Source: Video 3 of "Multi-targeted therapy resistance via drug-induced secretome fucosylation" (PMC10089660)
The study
The authors ask how proteins secreted by drug-treated cancer cells, and the sugars attached to them, relate to responses to targeted cancer drugs. They use cultured human cancer cells, mouse xenografts and patient samples.

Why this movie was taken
It is a live-imaging example of their mixed-culture tumour model, in which a small share (1%) of drug-resistant cells is mixed with a large pool (99%) of drug-sensitive parental cells and grown together as a 3D spheroid. Green (CellTracker-Green) marks the sensitive PC9 lung cancer cells; red (CellTracker-Red) marks PC9-ER, an erlotinib-resistant clone selected from PC9. The dyes label the two populations and do not report viability. The culture is treated with 0.1 µM erlotinib, an EGFR inhibitor. Single panel, confocal fluorescence; scale bar 100 µm. The printed clock runs from 00:00 to 48:00, apparently hours:minutes, whereas the caption says within 24 h; this mismatch is unresolved. The frame interval is not given.

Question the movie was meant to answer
How do the green and red cell populations in the spheroid each behave over time during erlotinib treatment?

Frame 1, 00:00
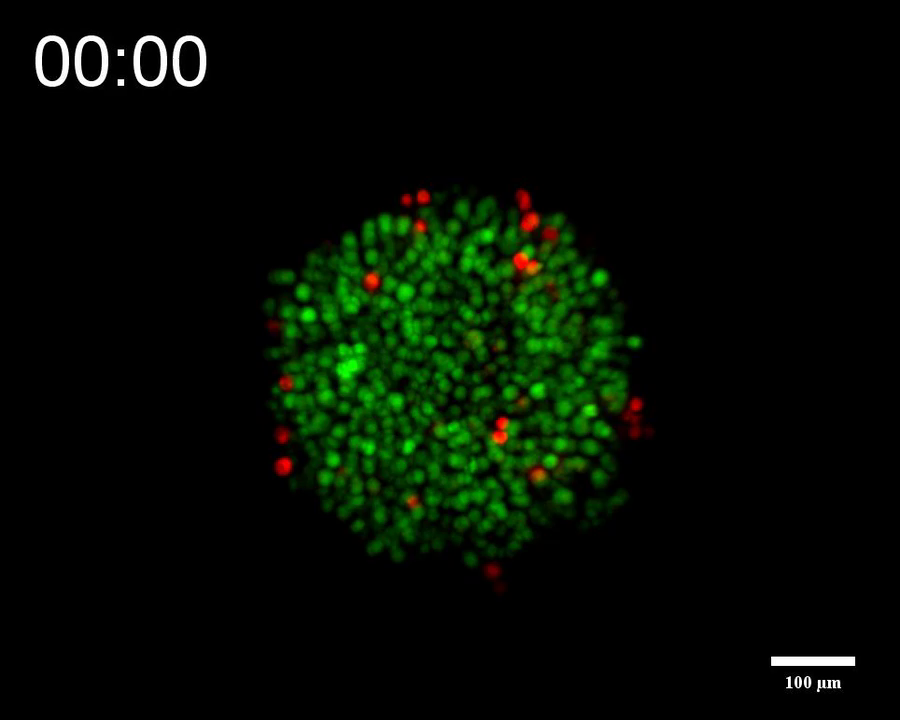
The spheroid is a small model tumour in which two related lung cancer populations share one space. From other work, PC9 cells carry an activating EGFR mutation and depend on its signalling through ERK and AKT to proliferate and survive. Erlotinib blocks the receptor's ATP site, which typically arrests such cells and can raise pro-apoptotic BIM. PC9-ER cells survive this block by a mechanism not given here. The experiment asks whether the rare resistant cells persist or expand under 0.1 µM drug while their sensitive neighbours respond, and perhaps influence one another through secreted factors.

At the start, sensitive PC9 cells form nearly the whole mass, a roughly round aggregate a little over 400 µm wide. Most are rounded and individually distinguishable, so they have probably not compacted tightly, and no widespread loss or fragmentation is evident. PC9-ER cells sit as singles, pairs and small groups, many at or just outside the rim, where they may have better access to nutrients and space, though drug also arrives there first. Mixed signal in a few cells probably reflects overlap in depth. CellTracker stays in the cytoplasm and dilutes with division, so later dimming alone will not mean death.

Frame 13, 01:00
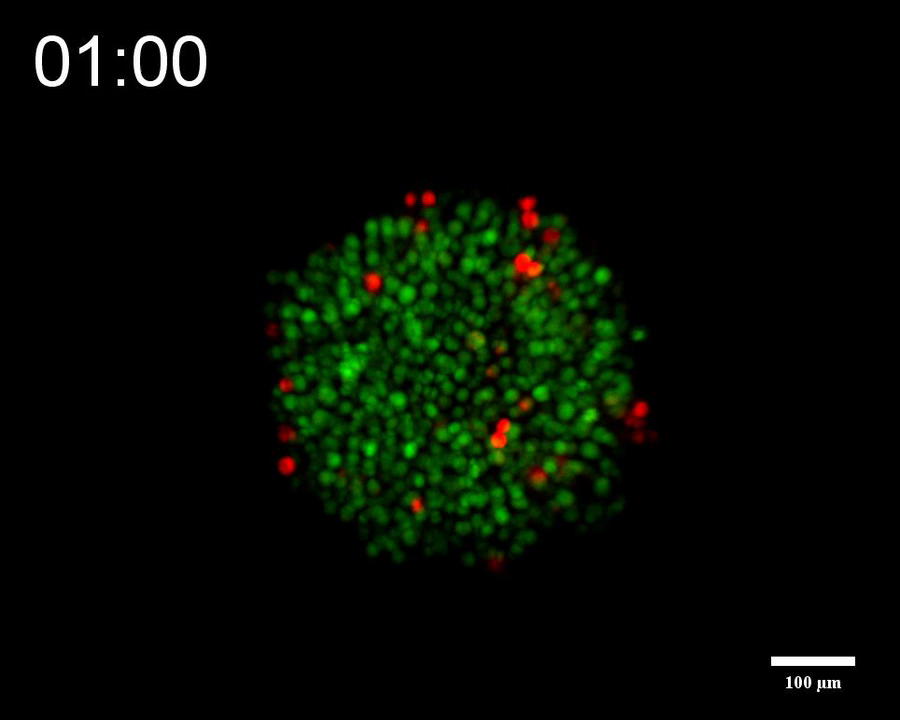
The two populations are still essentially intact after the first hour, as expected if the sensitive cells' response is so far only molecular. In other EGFR-dependent cells, an EGFR inhibitor rapidly inactivates ERK and AKT and can raise BIM within about three hours, whereas apoptosis is usually scored after a day or two (PMC2043012); drug may also need time to penetrate this mass. PC9 cells here keep their rounded outlines and the spheroid its width of about 440 µm, with no clear wave of fragmentation. PC9 dye signal already falls by about 16%, and the brightest PC9 cluster falls by the same share, so this is a population-wide fading, probably bleaching or early dye loss, rather than an event in that cluster.

PC9-ER cells stay mostly in the same places, with no clear division, so there is no sign of expansion yet. The loosely attached PC9-ER cells at one edge draw about a cell diameter closer to the rim, and an elongated pair at another edge becomes more compact. This is probably early adhesion and contractile tightening, although settling could contribute. It need not be a drug effect.

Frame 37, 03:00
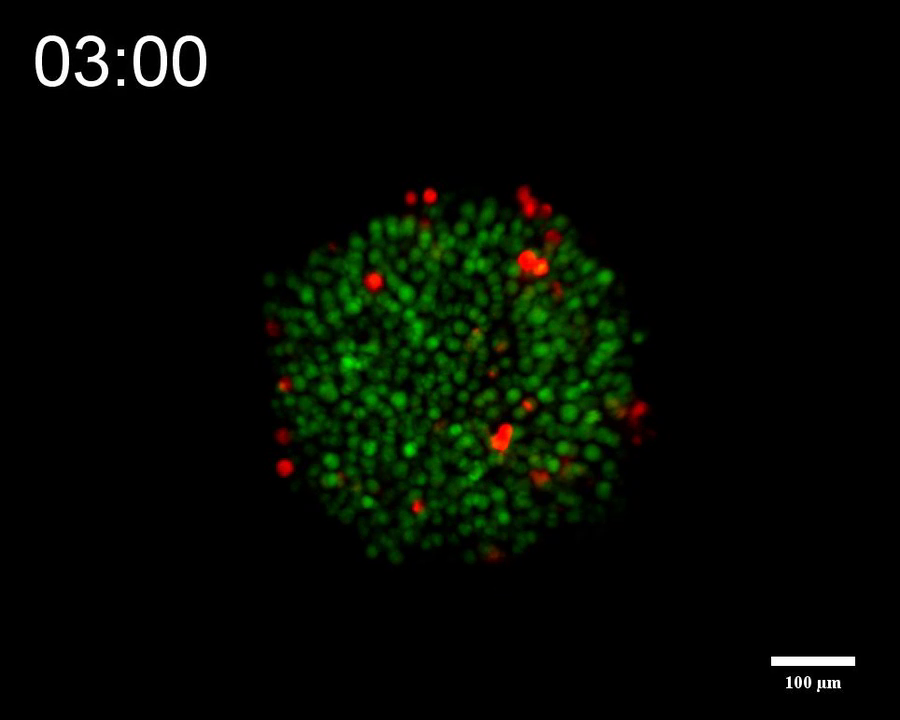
The PC9-ER cells are now remodelling their contacts while the surrounding PC9 population stays structurally intact. Deep in the spheroid, two PC9-ER cells that met at a narrow waist flatten against each other until their outlines form one compact body. This is what cadherin adhesion with cortical actomyosin tension would probably produce, though the dye cannot show the membranes, so overlap or fusion is not excluded. At the rim, another pair first compacts, then by 03:00 spreads into a three-lobed group projecting slightly outward. The third lobe could be a hidden neighbour moving into view, a protrusion or a division; no clear mitotic sequence settles it, so I would not call this expansion.

One central body carrying both dyes may be the first cell to die. It stays round and bright until about 01:30, shrinks at 02:00, and by 03:00 has broken into smaller unequal pieces. Apoptotic fragmentation would probably look like this, although two overlapping cells moving in depth could too.

PC9 cells remain rounded and closely packed, with no change in spheroid width and no wave of fragmentation. Their signal has fallen to about 70% of its start across core and rim alike, while about as many cells are resolved, so dye fading is the simplest reading. Three hours of EGFR inhibition has not yet caused visible mass death.

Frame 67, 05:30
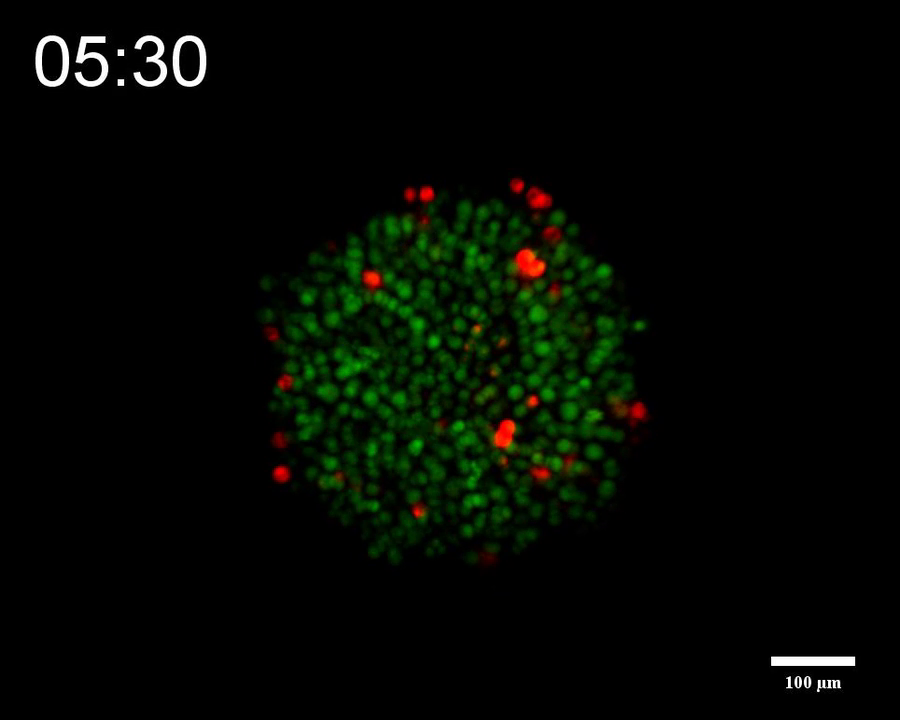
The PC9-ER cells are exchanging partners rather than visibly multiplying. In the three-lobed group at the rim, one cell moves away from its neighbours by about 04:00 and remains a separate round cell, while the others draw into a compact cluster. This rearrangement probably reflects weak, reversible adhesion combined with cortical tension and some motility, and it gives no clear sign of division. Further inside, another PC9-ER pair tightens as the smaller cell nestles against the larger. The deeper pair that looked merged at 03:00 again shows a waist between two lobes, which argues against the fusion I left open. A small body below it becomes distinct; it could be a shed fragment or a neighbour coming into focus.

The central body that had begun to break up at 02:30 becomes a set of separate small specks by 04:00, and these stay near the same place through 05:30. Sharp pieces that persist suit cell fragments better than one cell leaving the focal plane.

PC9 cells still fill the spheroid, whose width is essentially unchanged. Their signal is now about 59% of its start, and the brightest cluster has faded by the same proportion as the rest. An undiminished number of cells losing dye together suits fading, so any early erlotinib response remains molecular or confined to too few cells to thin the population.

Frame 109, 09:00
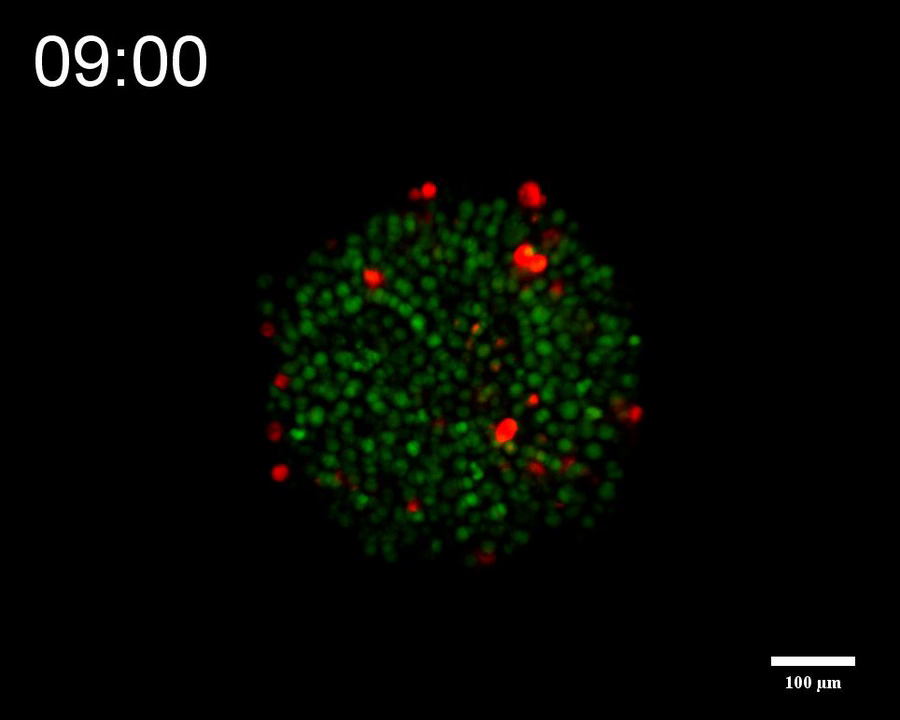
The PC9-ER cells are still rearranging their contacts, and the cell that had left the rim group now rejoins it. The group first loosens, with that cell staying at its outer side while another lobe separates on the opposite side by about 06:30. The resulting chain persists to about 07:30, then draws together into one compact cluster by 09:00. Protrusion and re-adhesion followed by actomyosin contraction would probably produce this sequence. The lobe count alone gives no evidence of division, because cells can hide behind one another. The deep pair also loses its waist again and becomes a smooth oval. This repeated change suits two cells deforming against each other, but the dye still cannot exclude fusion.

PC9 cells remain mostly rounded and as numerous as at the start in this plane, and the spheroid keeps its width, yet their signal has fallen to just under half. Core and rim lose it alike. Drug-induced death would more probably start in particular cells or places, so bleaching and dye leaving living cells explain most of this. After nine hours, EGFR inhibition may have slowed proliferation or begun apoptotic priming, but it has not caused visible widespread loss of sensitive cells.

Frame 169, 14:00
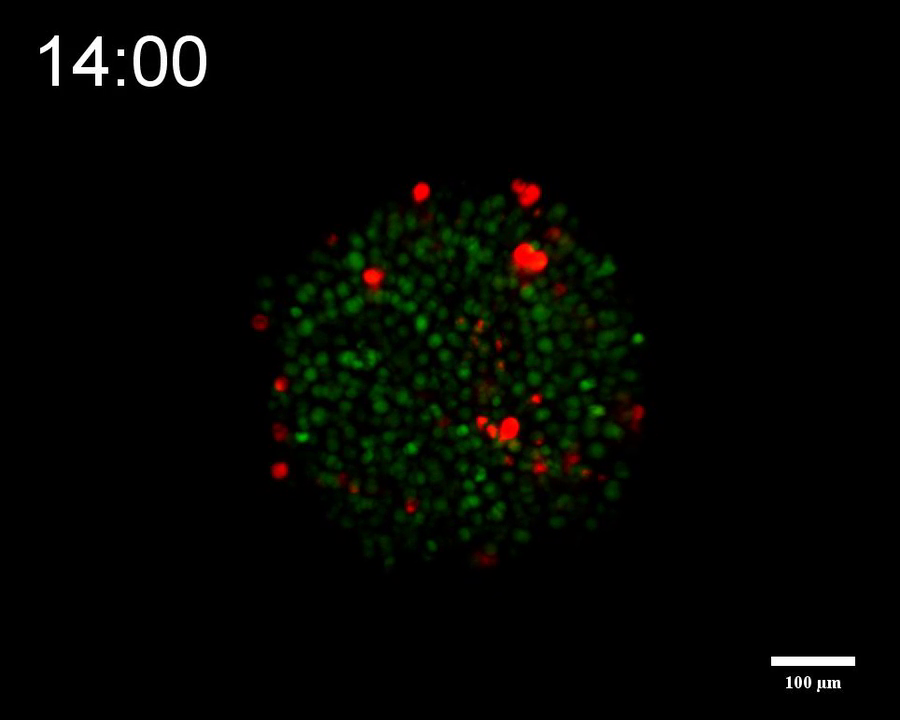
The deep PC9-ER body, stable as an oval until 12:00, changes abruptly: by 13:00 it has pushed out a narrow side projection, and by 14:00 two small rounded bodies lie beside a rounder, slightly smaller main body. This could be one cell of the former pair blebbing and breaking up, as in apoptosis, where ROCK-driven actomyosin contraction sheds cytoplasm. Resistance protects a population, not every cell. A beaded protrusion or a hidden neighbour emerging is also possible. The uneven sizes and lack of a mitotic sequence make an ordinary division less likely, so the extra bodies should not be counted as expansion.

At the rim, the smaller cell of one PC9-ER pair merges into its partner's outline by 11:30, while the compact group opens into lobes again, continuing the reversible contact changes.

PC9 signal falls to about a third of its start, but the cells themselves are not visibly lost: about as many rounded PC9 bodies are resolved in this plane as at 00:00, and they still pack the spheroid from core to rim. The fall is therefore mainly less dye per cell, through bleaching or dye loss. Death of a minority could still be hidden, because deeper cells come into view as the mass becomes more transparent.

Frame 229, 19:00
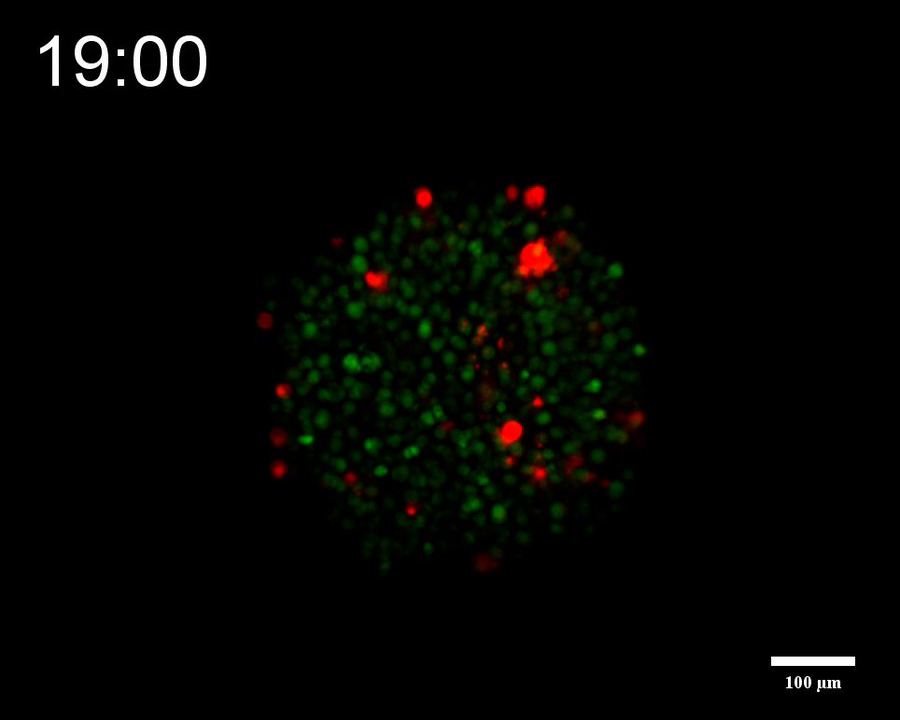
The PC9-ER cells continue to change shape and lose contacts, with no clear gain in number. Beside the deep PC9-ER body, the two small bodies lie clear of it by 15:00, stay paired and bright through 17:30, and are gone by 18:00, while the main body remains round and bright. This fits one cell surviving beside the remains of a dying partner. Loss of bright bodies within half an hour is abrupt for digestion by a neighbour, so they more probably burst, were carried away or left the focal plane.

Nearer the rim, the largest PC9-ER cluster keeps two smooth lobes until about 15:30, roughens on one side by 16:30, and is knobbly all round by 19:00, when its outline covers its largest area so far. Cortical contraction probably drives this blebbing; it could be early apoptosis or reversible, and the dye cannot tell which. In the outer group, one cell again detaches.

PC9 signal is down to about a quarter and the gaps between cells look wider, yet about as many PC9 bodies are still resolved as at 00:00, and the spheroid keeps its width. Most cells are thus fading in place. Some erlotinib-induced loss is possible, but it has not visibly thinned the population.

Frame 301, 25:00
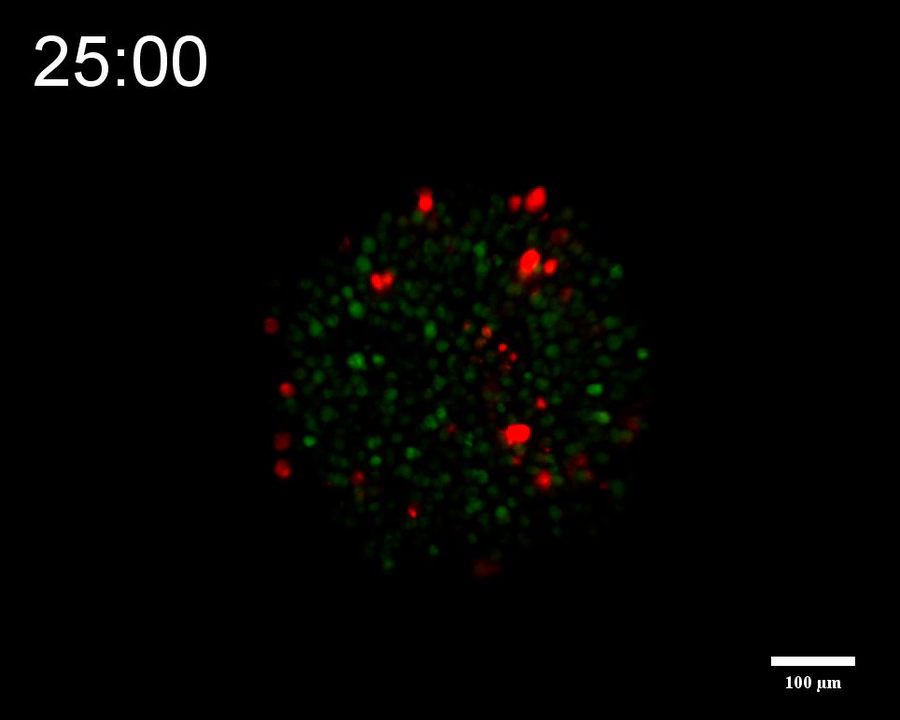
The largest PC9-ER cluster passes from vigorous blebbing into separation, without a visible division. It stays knobbly until 20:00, trails an irregular tail inward by 21:00, and loses about a third of its outlined area between 20:00 and 22:00. By 22:00 it has become a smooth elongated body with a smaller neighbour, which rounds up and separates by 24:00. This probably means that one cell died or shed cytoplasm while its partner survived, though reversible cortical blebbing remains possible. As the tail disappears, a small bright body lies about 50 µm deeper at 22:00; it covers a further 27 µm by 22:30, when it reaches the central specks, then slows sharply. By 23:30 a second body sits beside it. These may be shed fragments, carried inward quickly and then held, or small motile cells.

The deep PC9-ER body stays bright and widens sideways from 23:00, while the inner rim pair becomes clearly two-lobed, showing that its earlier merging was reversible.

PC9 signal falls to about 17% of its start, again alike in core and most of the rim, but a similar number of PC9 bodies can still be resolved and the spheroid keeps its width. Progressive dye fading explains this better than mass death, although loss of a minority of cells cannot be excluded.

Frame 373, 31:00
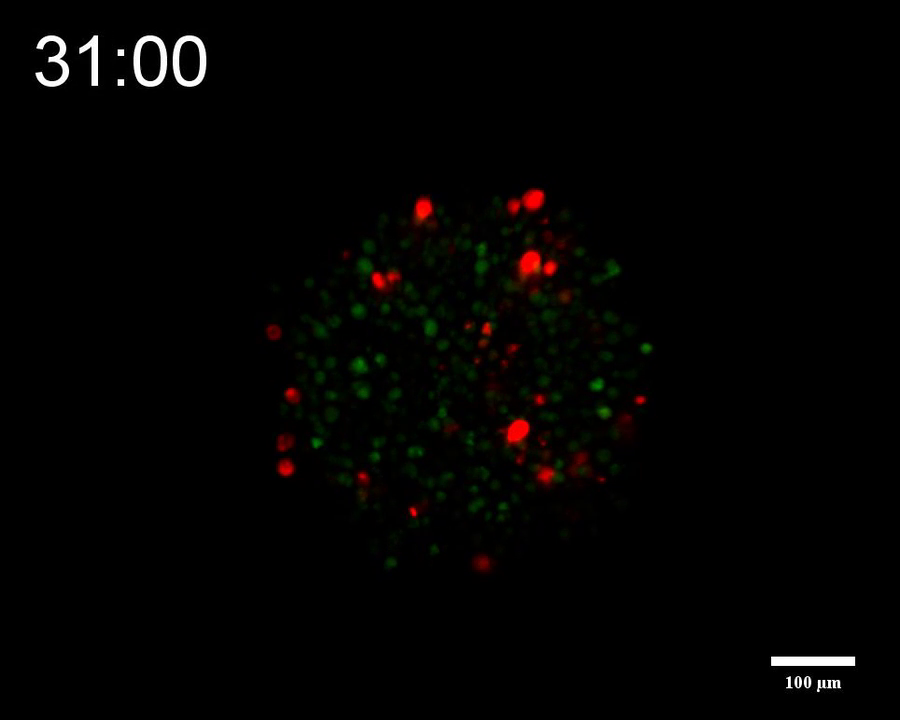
The surviving PC9-ER cells settle into more stable, rounded shapes after their earlier blebbing. The deep PC9-ER body, stretched sideways at 25:00, draws in its side bulge between 26:00 and 28:00 and stays a smooth tilted oval, probably through cortical contraction. The former blebbing cluster keeps its large body and separate small neighbour, with no further fragmentation. This favours survival of at least the larger cell, whatever its partner shed. The inner rim pair remains two-lobed and the outer group's main body becomes rounder, but no PC9-ER cell clearly divides. A small PC9-ER body appears at the opposite rim by 28:00 and persists, probably by moving into the focal plane.

The two bright central bodies fade by 26:00, and the remaining specks shift only slightly, which suits debris or engulfed fragments better than sustained migration.

PC9 signal falls to about a tenth of its start, and for the first time clearly fewer PC9 cells can be resolved. Fading alone would do this as weakly labelled cells sink below detection, and core, rim and lower margin lose signal at similar rates, with no front of death advancing from the drug-exposed edge. Erlotinib-induced loss remains possible, but this decline does not show it.

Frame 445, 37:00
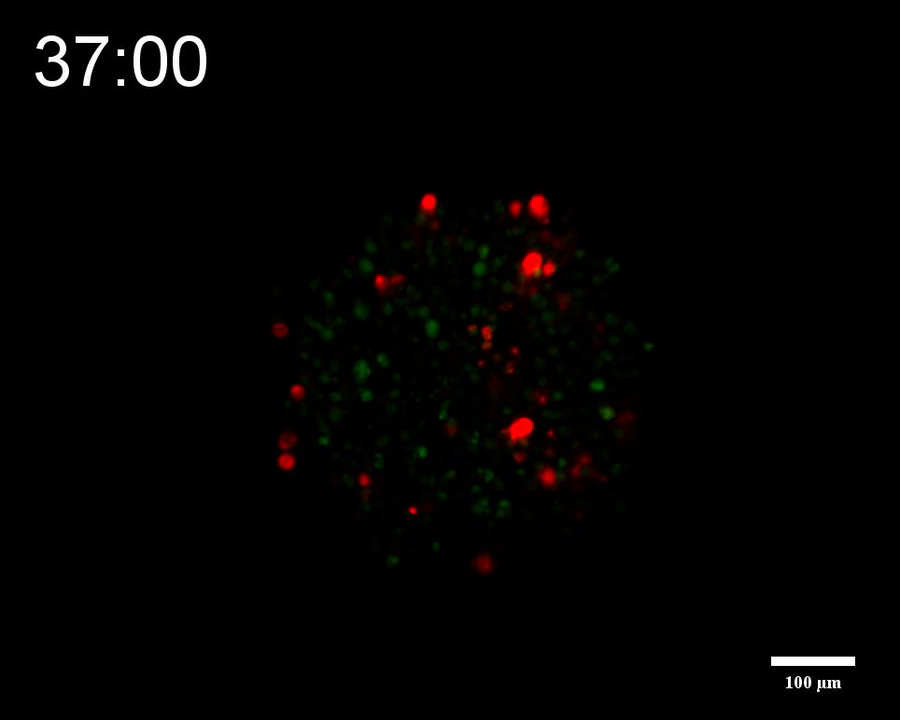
PC9-ER cells mostly persist and reshape while PC9 signal falls further, to about 6% of its start, but persistence is not uniform even among PC9-ER cells. The deep PC9-ER body stays a tilted oval until about 34:00, then turns flatter and tapers on one side by 37:00. This shows that its rounded shape was not a fixed endpoint, and cortical tension with renewed protrusion would probably explain it. One rim body loses its inner tail and becomes rounder and smaller. The large former blebbing body and its neighbour stay together, further supporting survival, and no division is clear. In the inner rim pair both lobes dim from about 35:30, and one thins into a streak by 37:00, probably as the pair deforms or tilts out of the focal plane, though dye leakage is possible. One small PC9-ER body at the rim disappears between 34:00 and 35:00, through lysis, detachment or loss of focus.

PC9 fading is uneven between cells: one bright rim cell drops to about 40% of its 31:00 brightness, while two bright neighbours keep about three quarters of theirs. Uniform bleaching alone would not produce this; leakage from a dying cell could, as could movement in depth, and the dimmed cell stays visible. The spheroid roughly keeps its width.

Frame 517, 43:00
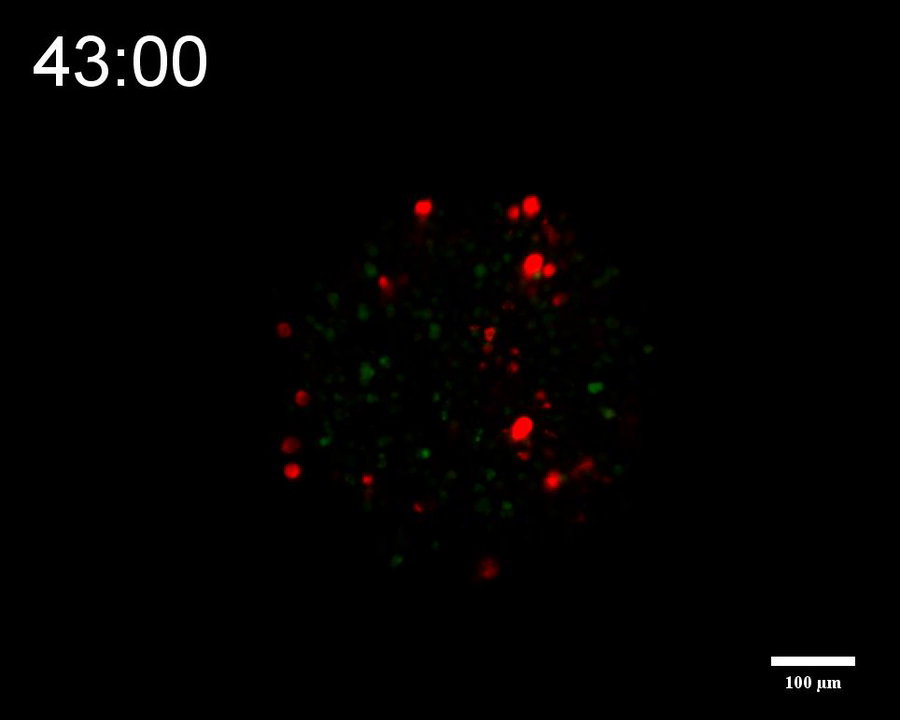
The PC9-ER cells still persist without clear expansion, while the PC9 signal falls to about 4% of its start. The deep PC9-ER body loses its taper by about 40:00 and is again a tilted oval, probably by retracting a protrusion through cortical contraction. The large former blebbing body keeps its small neighbour, further evidence that both remain intact. The rim body that had absorbed its small partner shows two lobes at 40:00, rounds up by 42:00, and begins to show two again by 43:00. This suits two cells sliding over each other, or reversible surface bulging, better than a division. Survival may not be uniform: in the inner rim pair, the lobe that had thinned drops again at about 41:00 and almost vanishes by 43:00, through dye leakage or movement out of focus. Near the deep body, a diffuse PC9-ER group gradually draws out into a streak, which may be migration or a cell coming into focus. The central specks barely move, again favouring debris.

Several rim bodies move inward by about 5–10 µm, which could mean slight compaction or partly drift of the whole spheroid. Fewer PC9 cells are distinguishable, as continued fading alone would produce, so any erlotinib-induced loss stays hidden. The steadier PC9-ER signal does not rule out dye fading, because the dyes differ and the brightest PC9-ER bodies look saturated.

